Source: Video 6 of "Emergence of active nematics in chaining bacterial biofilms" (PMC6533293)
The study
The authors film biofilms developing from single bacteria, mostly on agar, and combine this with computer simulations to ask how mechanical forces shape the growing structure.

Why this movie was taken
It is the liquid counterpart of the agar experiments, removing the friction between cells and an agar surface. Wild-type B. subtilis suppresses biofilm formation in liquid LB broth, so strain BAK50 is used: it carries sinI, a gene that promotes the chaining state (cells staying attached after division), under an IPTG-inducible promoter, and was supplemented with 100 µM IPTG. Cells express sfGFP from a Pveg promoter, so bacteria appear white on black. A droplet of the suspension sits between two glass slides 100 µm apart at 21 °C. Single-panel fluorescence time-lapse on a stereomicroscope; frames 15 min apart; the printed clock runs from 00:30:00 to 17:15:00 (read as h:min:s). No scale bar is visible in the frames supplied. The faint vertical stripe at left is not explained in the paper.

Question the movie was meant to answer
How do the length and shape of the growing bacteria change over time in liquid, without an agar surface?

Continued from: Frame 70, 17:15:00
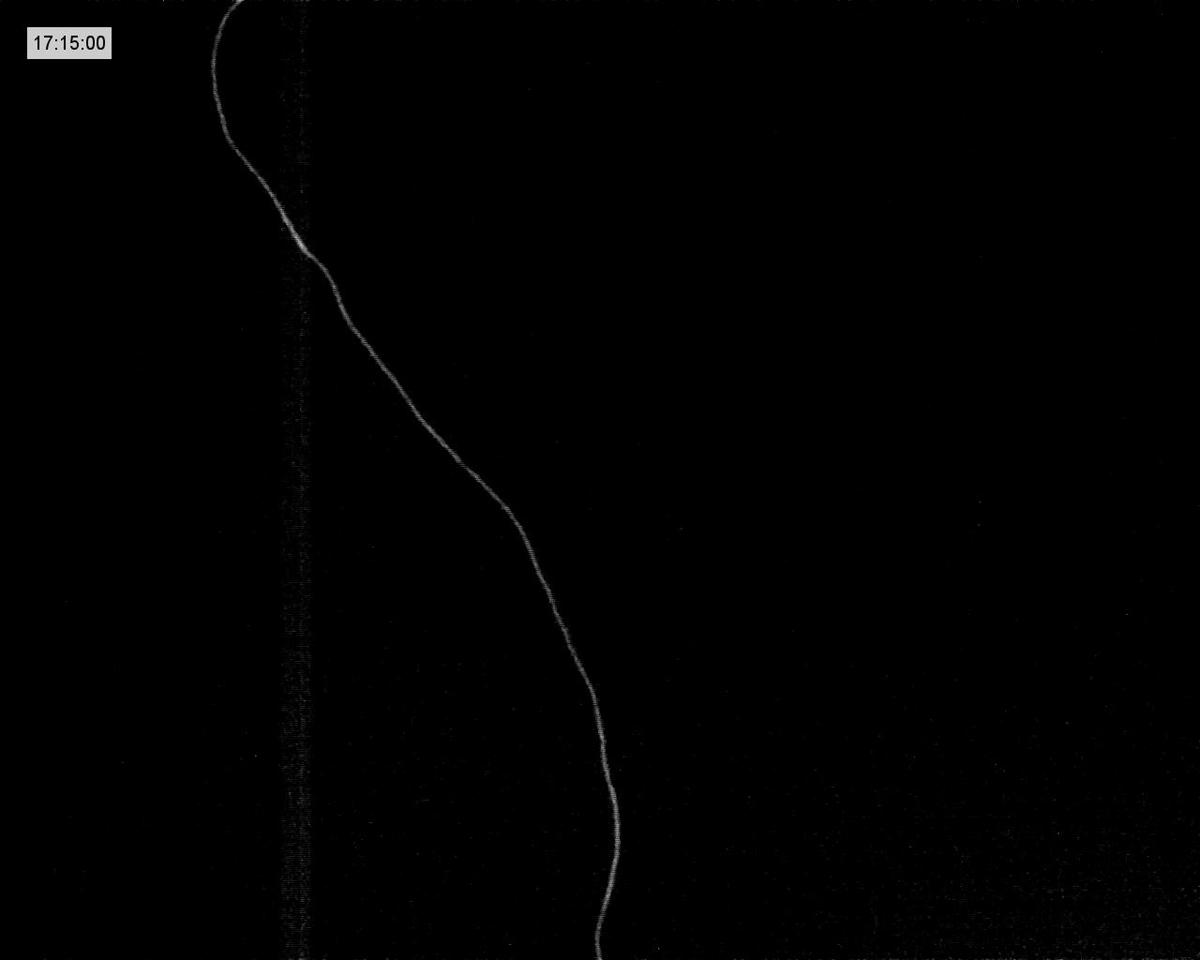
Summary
An IPTG-driven sinI strain of *B. subtilis* grows as one chain. Its rods probably insert wall along their sides, and daughters stay joined, although sfGFP does not resolve septa. From a stubby rod at 00:30, the chain lengthens nearly exponentially, doubling about every 2.3 to 2.5 hours and reaching roughly thirty- to fortyfold by 13:00. At 16:00 its visible contour is at least 65 times the founder's, which fits the same rate. No break is seen. The sfGFP signal per unit length falls at least fivefold by 13:00 while the total keeps rising, probably because growth dilutes protein made earlier; bleaching may add to this.

The chain is straight until 04:30, bends near one end by 04:45 and gains a second curve by 06:15. From 07:30 the long arm's tip curvature repeatedly reverses. The chain forms a broad wave by 13:00, moves through depth (clearly at 12:45 and 14:15), folds into a U at 16:00 and reopens by 17:15. Smaller bends may be set in the wall and roll in and out of view; the largest folds are probably elastic, because they open too far to be hidden in the shallow gap. I favour growth-added twist for the reversals, with flow as the main alternative.

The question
In liquid, the bacteria grow from a short straight rod into a very long, slender, unbranched chain that bends into changing three-dimensional waves and arches. The movie answers the length part clearly until 13:00 and as a rough minimum at 16:00; after that, edge losses and tilt prevent measurement. It answers the shape part descriptively: compare 00:30 (straight), 06:15 (two gentle bends), 14:15 (out of focus plane), 16:00 (U) and 17:15 (shallow wave). Without agar friction the chain still bends, but no fold tightens in one place. In the study's agar movie, by contrast, an interior bend stays put and tightens into a loop, and the authors' caption for this liquid movie says localized buckling is not observed. By rough estimate, drag from such slow growth is well below the load needed to buckle the chain at 13:00. Flow and glass contact are uncontrolled, and this is one chain.

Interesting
1. The long arm's tip flips side repeatedly, and the gaps between flips shorten from about an hour near 08:00 to roughly 20 to 45 minutes by 11:30; the short end's hook also flips after 16:00. Growth-added twist predicts this speeding up, since a longer chain adds more twist per minute, and single B. subtilis cells are known to twist as they elongate (PMC8561393). In the study's later liquid movie, filaments form looped cords, which the authors attribute to supercoiling. Moderately confident of rolling, less of its cause. Test with tracer beads to measure flow, faster three-dimensional imaging of surface-marked cells, and growth arrest, which should stop growth-driven rolling.

2. The proportional growth rate stays roughly constant as the chain begins to bend and wave, so bending and drag seem not to slow wall synthesis detectably. Fairly confident for the whole chain until 13:00; single cells are unresolved. Test by labelling septa and new wall, then comparing elongation in bent and straight segments.

3. The short tip hardly advances from 00:30 to 06:15 while the other end extends, then creeps outward and moves freely after 11:15. It could be transient adhesion to glass, perhaps by matrix. Low confidence, because drift could mimic it. Test with passivated glass, fixed reference beads and matrix mutants.

